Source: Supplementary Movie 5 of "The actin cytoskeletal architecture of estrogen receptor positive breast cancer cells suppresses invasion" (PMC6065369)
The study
The authors ask how estrogen and its receptor affect the actin cytoskeleton, edge movement and invasion of estrogen receptor-positive human breast cancer cells, using cultured cell lines, mouse xenografts and patient tumor samples.

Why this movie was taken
It examines the relationship between myosin-based contractility at the cell edge and the movement of that edge. Two estrogen receptor-positive lines are shown side by side, MCF7 on the left and T47D on the right. Cells express iRFP-Lifeact, which labels actin filaments (shown in black on a white background), and MLC-mRuby2, a tagged myosin light chain (magenta). Imaging is live TIRF microscopy, which shows the part of the cell close to the glass, at 1 frame every 20 s. The ROCK inhibitor Y-27632 (25 µM), which reduces contractility, is added at 10 min; a label in the frames marks its presence. The printed clock (h:min:s) runs from 0:00:00 to about 0:40:36. Scale bars 10 µm.

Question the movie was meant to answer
What happens, if anything, to actin, myosin light chain and the movement of the cell edge when ROCK is inhibited, and is it similar in the two cell lines?

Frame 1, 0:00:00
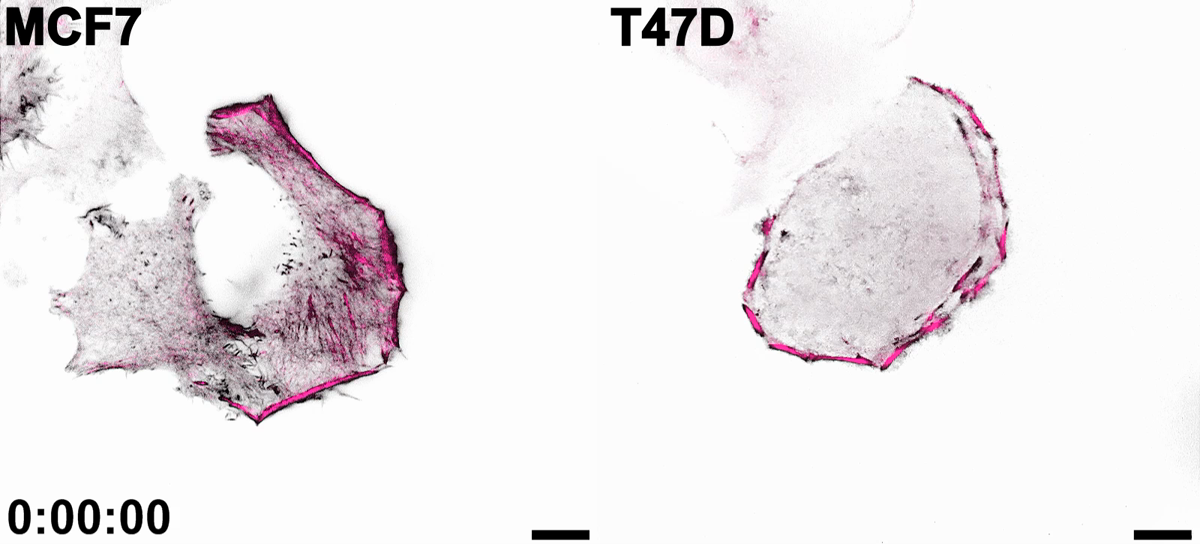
These estrogen receptor-positive cells hold their free edges with bundles of actin and non-muscle myosin II, anchored at adhesions. In other cells, ROCK keeps this myosin active by phosphorylating its light chain and inhibiting the phosphatase that would reverse it. The bundles then pull along and inward on the membrane, opposing the actin polymerisation that pushes it outward. Adding Y-27632 at 10 min will test whether that contractility restrains the edge. MLC-mRuby2 shows where myosin sits, not whether it is phosphorylated.

Before the drug, both lines look contractile at the periphery. The MCF7 cell carries thick, myosin-rich cables along its outer edge, straight or gently bowed between pointed corners, as expected of a cable under tension between anchorage points. It also has myosin-decorated fibres inside and a few thin spikes outside, but no broad lamellipodium. The empty oval is either a gap or membrane too far from the glass for TIRF.

The T47D cell concentrates myosin in a segmented rim, with little in its basal interior; the rim is missing on the side facing its neighbour, perhaps because cell contact alters the cortex there. One still frame cannot show whether either edge is moving.

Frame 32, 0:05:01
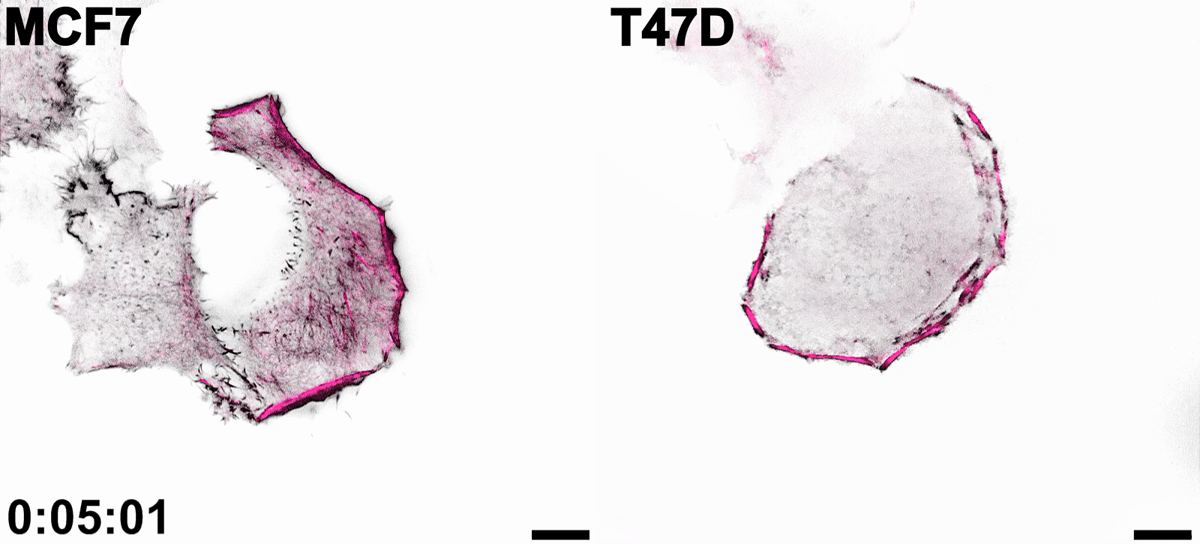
Before any drug, both cells hold their main free edges almost still, so this interval is the baseline. The MCF7 outer cables and the T47D rim keep nearly the same corners for five minutes, consistent with myosin pull and adhesion balancing actin's push. Short actin fringes come and go outside the MCF7 cables without a lasting advance. In T47D, the myosin patch near the neighbour has become part of a straighter edge cable, suggesting local bundling or tightening.

The MCF7 group is not static everywhere. At the border facing its neighbour, a small actin tuft grows steadily into a spiky patch roughly 10 µm across, with branching actin ridges and little MLC. Actin assembly, probably Arp2/3- or formin-driven, can therefore extend membrane without ROCK inhibition where no myosin cable is present, although remodelling of a cell-cell contact could look similar. Meanwhile, the thick bundle below the empty oval thins and breaks into short pieces, so some internal actin turns over within minutes.

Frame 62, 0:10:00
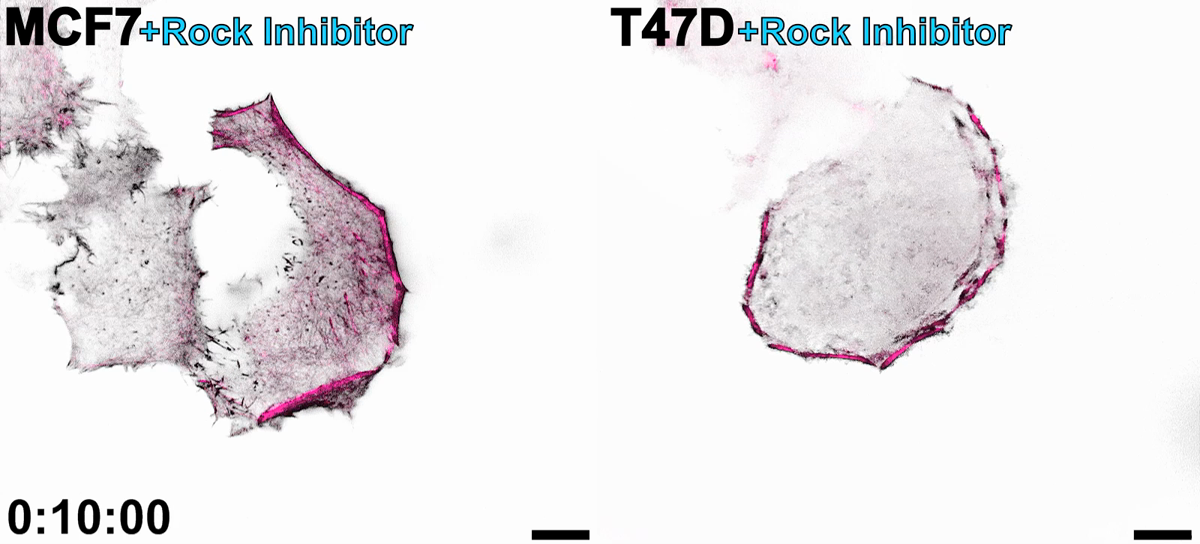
Both cells largely keep their contractile rims up to drug addition, but actin assembly now makes headway outside one MCF7 cable. From about 8 min, the cell pushes a spiky, actin-rich sheet several micrometres beyond its lower outer cable, while the MLC-rich bundle stays in place behind it. This began before the inhibitor label appeared, so it is spontaneous. It also qualifies the earlier idea that protrusion needs a myosin-free border: membrane outside a cable can extend, probably by branched actin growth, without the cable dissolving.

At the border with its neighbour, the MCF7 actin patch loses its thick ridges and becomes a smoother, broader sheet. A faint actin tuft inside the empty oval suggests that membrane there is touching the glass.

The T47D cell keeps its corners and segmented myosin rim, with only faint actin fringes outside its free side. Its MLC has dimmed by about a fifth since the start, equally in the rim and the interior, so slow photobleaching is more likely than rim disassembly. The drug label has just appeared, so none of these changes can yet be credited to ROCK inhibition.

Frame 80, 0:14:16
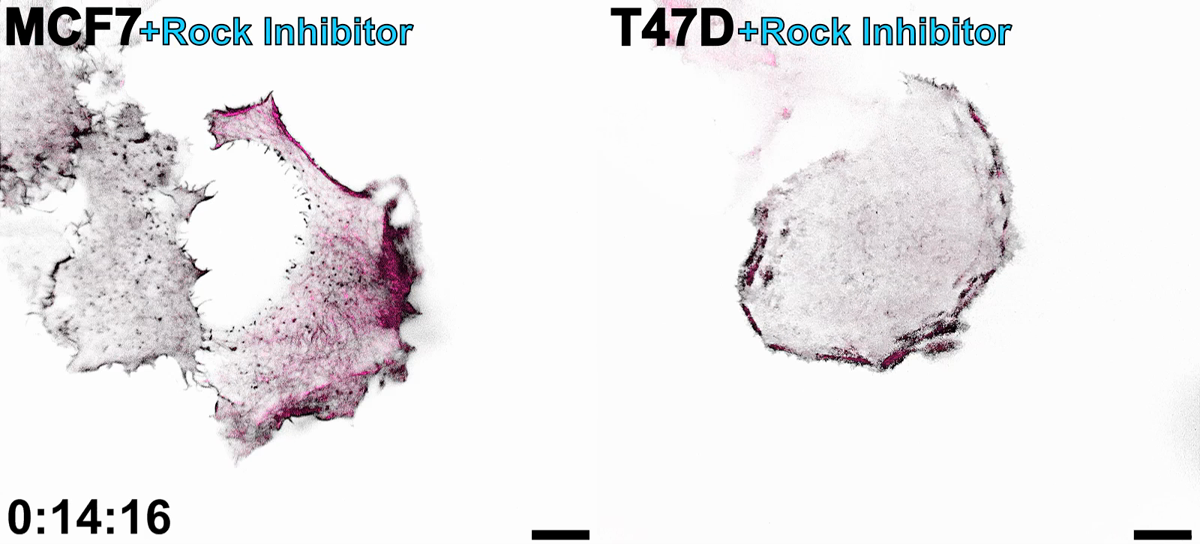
Both lines lose rim myosin quickly after Y-27632: bright MLC is already depleted in the first image after addition, at about 11.5 min. The lower MCF7 cable thins and loses most of its MLC by about 12 min, then the outer side cable spreads into a broad, mixed actin-MLC band from about 13 min. The cell's total basal MLC signal falls only slightly, so myosin there is dispersing rather than vanishing, as expected if lower light-chain phosphorylation lets filaments disassemble and tension fall. Membrane now pushes past the old edge: ruffled actin fringes and a thin loop appear beside the side cable, and the pre-existing lower sheet reaches farther. The neck narrows from about 8 to 5 µm at its thinnest, but its inwardly curved cable persists, so relaxation is uneven.

T47D's myosin responds just as fast. Its rim loses about half its remaining MLC by 14 min while interior MLC does not fall, so bleaching cannot explain the loss. Its edge responds more mildly: the rim frays into short actin-rich bundles, and a fringe gains up to about 4 µm at one lower stretch but about 1 µm or less elsewhere.

The timing favours ROCK inhibition, though the lower MCF7 sheet started earlier. The neighbouring MCF7 cell's gap-facing border instead becomes scalloped, perhaps through local retraction.

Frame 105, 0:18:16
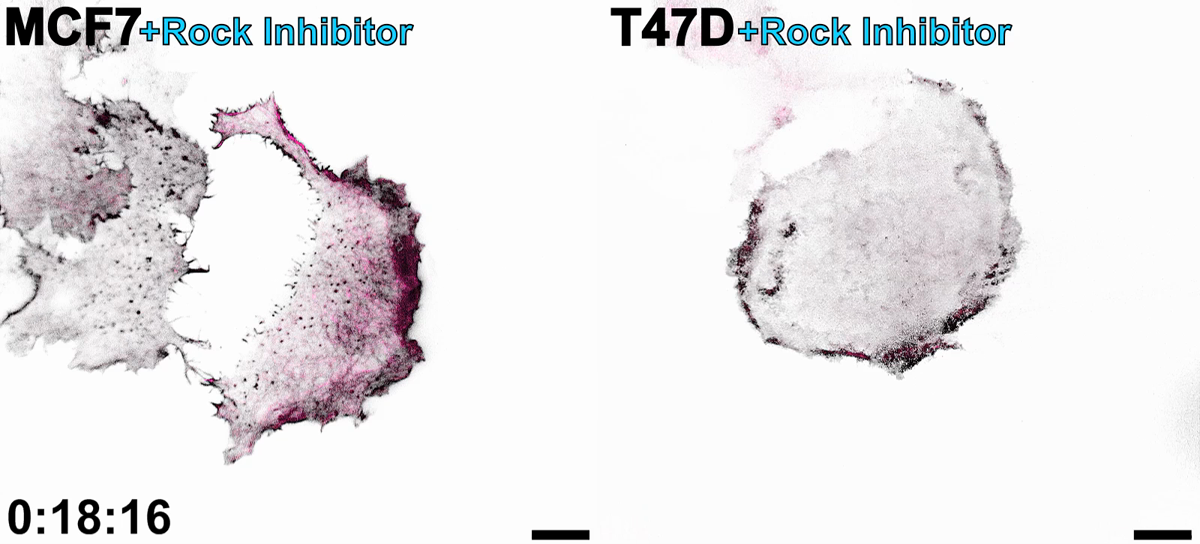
Under ROCK inhibition, the MCF7 cells now spread by actin-rich protrusion, although the edge keeps some myosin. At the shoulder where the neck cable met the side cable, ruffles and the open loop consolidate into a dense actin sheet about 5 µm beyond the old cable. Fibres in the interior give way to diffuse MLC and actin puncta, consistent with less bundling. Yet the side band narrows again into a dense actin-MLC strip at the edge; residual myosin or ruffle thickness could explain it. The outer half of the lower sheet gains about 3 µm, while its inner half holds.

Below the oval, the spiky bridge joining the two MCF7 cells parts into a few thin strands, so the gap opens and widens there, probably as adhesion and contact weaken. Higher up, the neighbouring cell's border pushes into the gap, while a third, MLC-positive cell extends a lobe across their contact, probably overlapping it.

T47D keeps losing rim MLC, and its bundles fragment into granular actin. Its roughened free edge stands only about 2–3 µm beyond its pre-drug line. From about 15–16 min, it also assembles short actin arcs just inside the rim, a new basal structure rather than edge advance. The two lines thus share the loss of rim myosin but not the extent of spreading.

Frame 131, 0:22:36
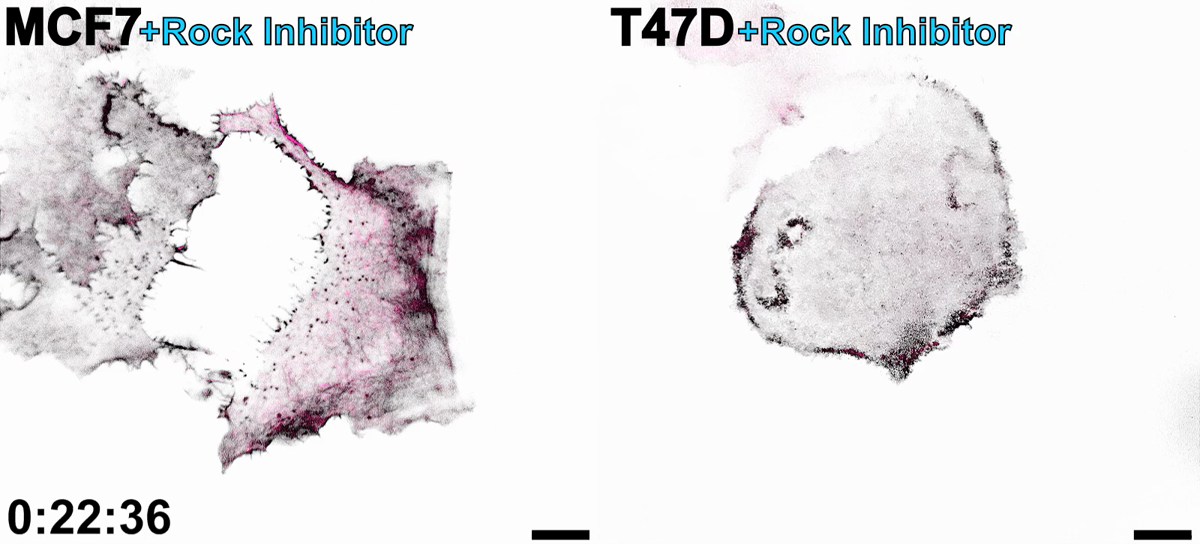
The MCF7 cell now breaks past its remaining myosin band, building a broad, MLC-poor lamellipodium. Thin actin sheets emerge at the shoulder from about 19.5 min and at the lower outer corner by about 20 min, flanking the MLC-dense strip. They join in front of it by 21 min, and the edge gains roughly 5 µm along the side and more at the corners. Protrusion thus seems to start where contractile material is sparser, probably by branched actin assembly. The strip stays behind and splits into looser streaks, supporting residual myosin as a local restraint, although delayed drug action or regrowth of adhesions could also set the timing.

Outgrowth is polarised: the neighbouring MCF7 cell's lower gap-facing border retreats several micrometres, and openings widen higher up. Weakened adhesion or rearranged contacts may explain this.

T47D makes almost no net advance. Its rim stays fragmented and MLC-poor, while actin arcs inside the edge persist and another develops opposite, perhaps as ruffles or podosome-like assemblies. Losing rim myosin is evidently not sufficient for rapid protrusion here.

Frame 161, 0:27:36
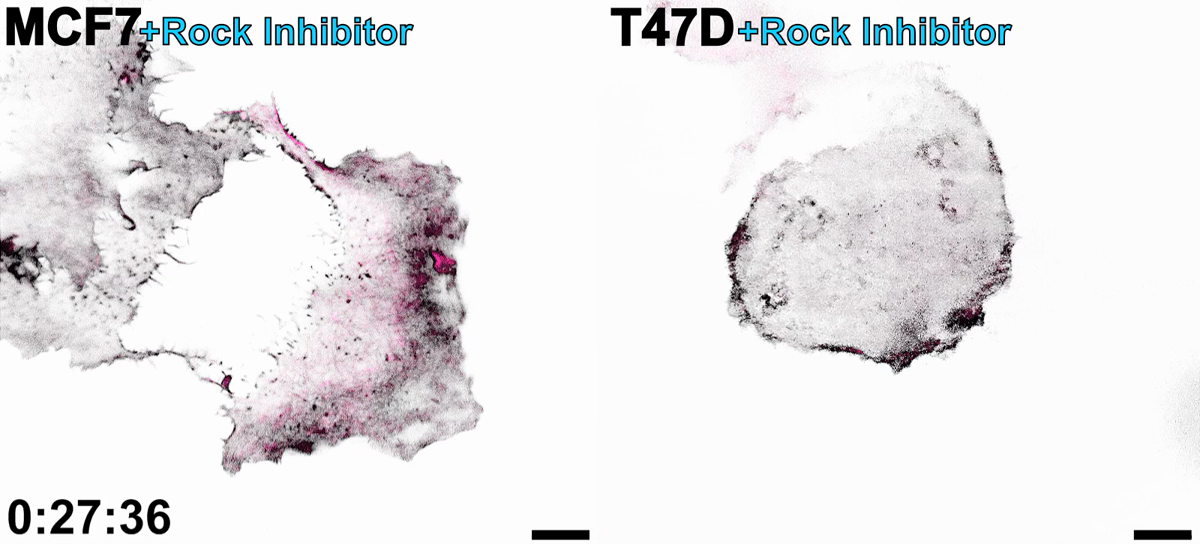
The MCF7 cell keeps its ROCK-inhibited lamellipodium, but its edge now moves unevenly: it gains only about 2–3 µm at the side and corners. The smooth margin becomes lobed and ruffled from about 25 min, suggesting local cycles of protrusion and folding back. The side myosin strip breaks into separate patches, and the lower band disperses by about 26 min. The lower edge is briefly scalloped there, then fills out again, consistent with falling local tension.

One MLC-bright, actin-poor patch instead grows at the side edge. It could be myosin gathered in a fold or small bleb, so MLC accumulation need not mean a tensed cable. Basal signal fades beside the gap, probably because membrane thins, retracts or lifts from the glass. Below the gap, the two cells stay tethered by a thin actin strand that stretches between them as they separate.

The neighbouring cell extends several micrometres along the neck, so its outgrowth is directional too.

T47D barely advances. Its internal actin arcs curl into small rings by about 26 min, then resolve into clusters of puncta, the lower one tightly packed, so these assemblies remodel within minutes. Patches of rim actin and some MLC persist.

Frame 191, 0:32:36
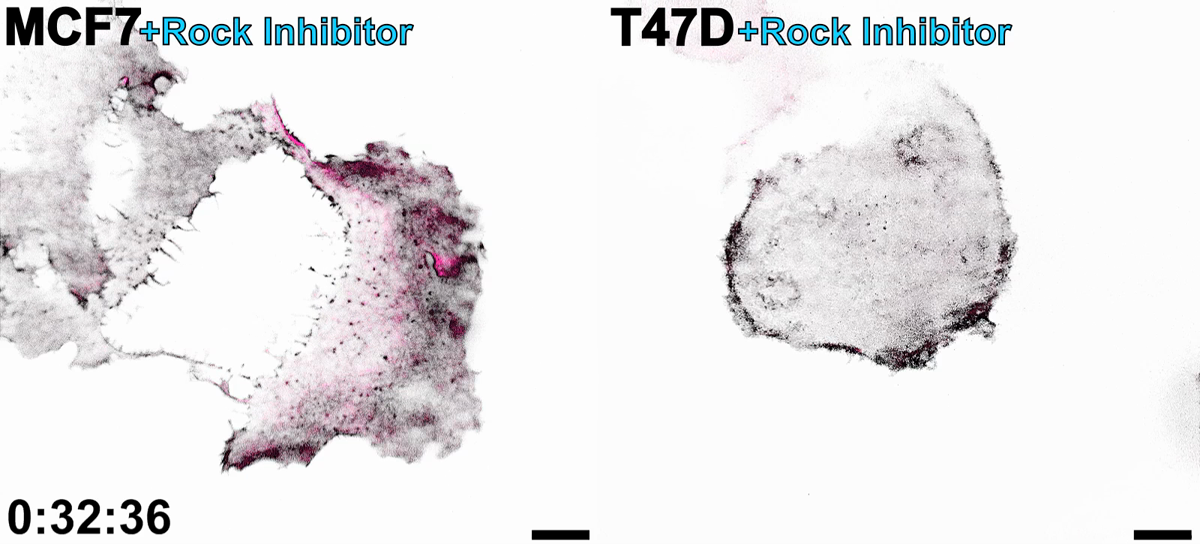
The MCF7 cell keeps protruding under ROCK inhibition, but net advance is now confined mainly to the outer side near the shoulder, about 3–4 µm. A thin sheet pushes past the MLC-bright patch by about 29 min, collapses into a dense ruffle, then reopens as a loop that largely fills in by 32.5 min. Membrane thus grows around this patch, now actin-bordered on its inner side, which fits a fold better than a restraining cable. MLC and actin also gather again at the shoulder and lower edge. Residual myosin activity could assemble bundles there, or thickened ruffles could raise the signal. The lower outer corner makes no net gain.

Both MCF7 borders withdraw further from the gap, leaving spikes that resemble retraction fibres, and an opening widens in the neighbour; loss of adhesion is probable.

T47D still barely advances. Its actin puncta regroup into ring-like clusters at two sites: the compact lower cluster re-expands, while on the opposite side the upper group enlarges as the lower one fades. Such repeated assembly at the basal membrane suggests self-renewing structures, perhaps podosome-like rosettes or actin waves.

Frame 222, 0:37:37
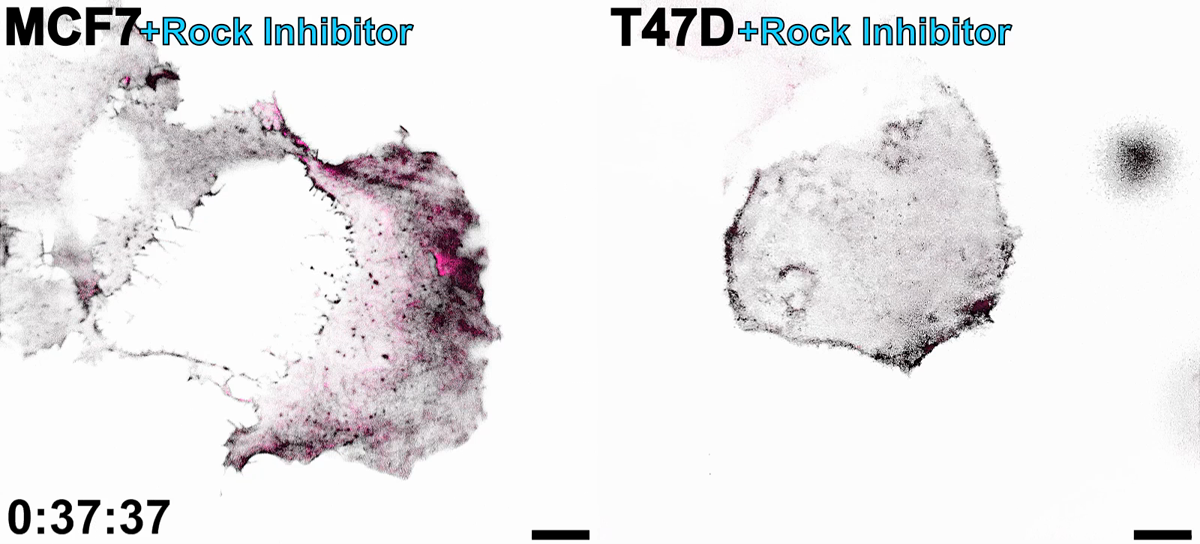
The MCF7 cell keeps extending under ROCK inhibition, with actin growth outpacing local collapse. A faint, spiky sheet adds about 2–3 µm along the middle and lower outer side by 34 min, then largely holds while denser actin fills in behind it. An indentation already present in the lower margin deepens into an actin-lined notch by about 34 min. A pale flap then bridges and fills it over the next one to two minutes, and the margin outside it ends about 3 µm farther out. This probably reflects branched actin growth with fluctuating adhesion.

Behind this edge, actin and MLC thicken again and the loop beside the MLC-bright patch narrows, which fits a fold closing. Because the edge does not pull back, this MLC is not acting as an effective restraint. The neck cable loses its continuous MLC line and narrows into actin-rich pieces. The gap-facing border stays ragged, leaving isolated actin spots, perhaps remnants of adhesions.

T47D makes no net advance; its lower margin straightens towards one point and MLC persists at corners. More actin rings assemble, including a new upper group from about 35 min, supporting recurrent rosette-like or ruffle dynamics; matrix degradation is untested.

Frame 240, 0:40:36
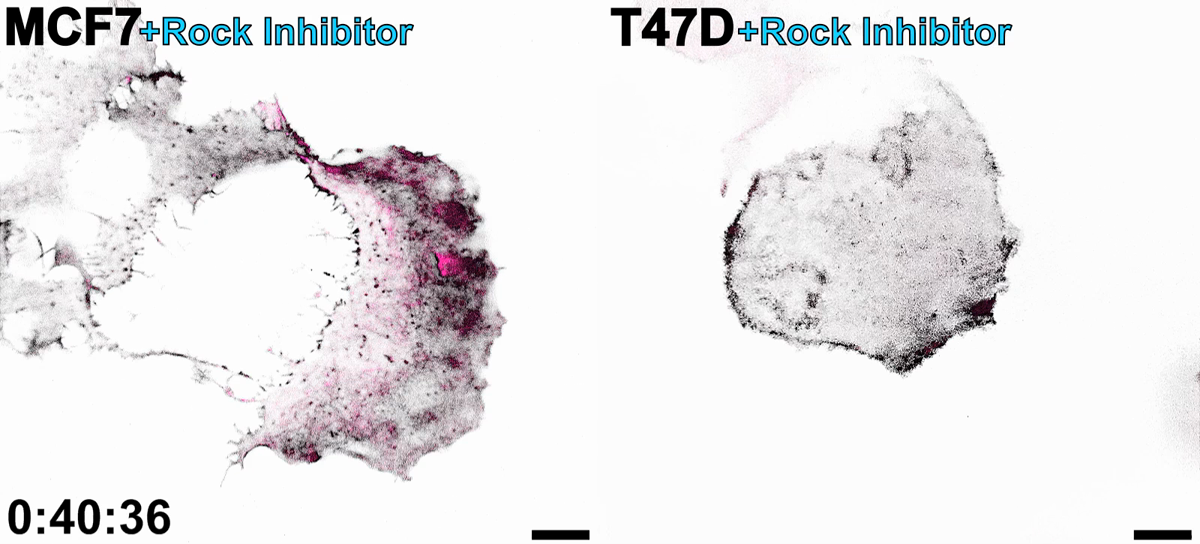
After 30 minutes of ROCK inhibition, the MCF7 cell holds its spread margin and remodels it, gaining only about 1–2 µm along parts of the outer side. Behind that edge, MLC and actin condense into separate patches, including a compact new one nearer the shoulder, while the lower sheet develops actin-poor areas. Such patches could be folds or residual myosin clusters, but they no longer form a continuous cable. The inner lower tip thins and withdraws, leaving fine spikes like retraction fibres, and openings widen among the neighbouring cells, so basal attachment is still being lost.

T47D still makes no net advance. Its lower internal actin arc closes into a ring, expands to about 8 by 11 µm by 40 min, then breaks into beads, supporting cyclic rosette-like or ruffle assembly. MLC stays concentrated at one corner, where dense actin also broadens inward.

Overall, both lines lose continuous rim myosin, but only MCF7 spreads substantially. ROCK-dependent contractility probably restrains its edge; T47D apparently needs something more. With one example per line and no vehicle control, that difference remains tentative.

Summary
These breast cancer cells hold their free edges with actin–myosin II bundles whose pull opposes actin-driven protrusion; in other cells, ROCK sustains that pull by keeping myosin light chain phosphorylated. Before the drug, both lines keep MLC-rich rims and nearly fixed corners, although from about 8 min MCF7 extends an actin sheet beyond one intact cable.

By the first image after Y-27632, at about 11.5 min, both rims have lost bright MLC; the MCF7 cables then thin and spread over the next few minutes. From about 19.5 min, MLC-poor lamellipodia emerge beside the remaining side band and join in front of it by 21 min. That outer edge ends roughly 15 µm beyond its starting position, and about 20 µm at the lower corner, while the gap-facing borders withdraw, the neck narrows and contact with the neighbour thins to a strand. MLC later regathers as separate patches behind the edge, not as a continuous cable.

The T47D rim fragments into granular actin and loses most MLC, except at corners. Its edge roughens and advances about 1–3 µm, up to 5 µm locally, while its lower margin draws in by 1–2 µm. Actin arcs and rings form inside it from about 15–16 min.

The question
ROCK inhibition is followed by loss of continuous edge myosin and of bundled actin in both lines. MCF7 then protrudes strongly, whereas T47D gains little, so the two lines share the loss of rim myosin but not its extent at the edge. The movie answers partly. The frames at 0:00 and 10:00 show the contractile rims, and 22:36 to 40:36 show the dispersed myosin and MCF7 spreading. Slow bleaching probably accounts for the roughly one-fifth dimming of T47D MLC before the drug, but not for the rim loss afterwards, because the interior did not dim with it. Contractility probably restrains the MCF7 edge, but one sheet began extending before the drug. There is one field per line and no vehicle control, and tension and MLC phosphorylation are not measured.

The same study's movies at 50 and 75 µM inhibitor support the MCF7 result: control MCF7 edges lose MLC and advance roughly 13–30 µm where measured. MCF7 cells overexpressing the actin regulator EVL also lose bright rim MLC but advance only about 1–5 µm. Losing rim myosin is therefore not sufficient for spreading; whether EVL or a similar factor holds the T47D edge is a guess.

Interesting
First, T47D repeatedly assembles internal actin rings after the drug (from about 15–16 min, then 22:36, 32:36, 40:36), one reaching about 8 by 11 µm. TIRF favours structures at the basal membrane, such as podosome-like rosettes or ventral actin waves, over dorsal ruffles. In another breast cancer line, ventral rosettes expand as waves and disassemble within minutes, with cortactin, Arp2/3 and WAVE [PMC4370635]. I am confident they recur, but unsure of their identity. Cortactin, Tks5 and vinculin staining plus a fluorescent-gelatin assay would help separate these.

Second, the gap beside the MCF7 cell widens from about 14 to 36 µm, both borders withdrawing while the opposite edge advances and leaving spikes like retraction fibres. Losing ROCK activity may weaken adhesion on one side or polarise the cell, though membrane lifting out of the TIRF field could contribute. Confidence is moderate; paxillin imaging with a whole-cell membrane marker would test it.

Third, MLC regathers in MCF7 patches despite the inhibitor, most clearly in the bright patch at 32:36. Control MCF7 cells at 50 and 75 µM show no such recovery, which fits incomplete ROCK inhibition here, but they are different cells. Membrane folds, or myosin assembled through MLCK or MRCK, also remain possible. Confidence is low; a dose series, confocal z-stacks, phospho-MLC staining and added MLCK or MRCK inhibitors would distinguish these.

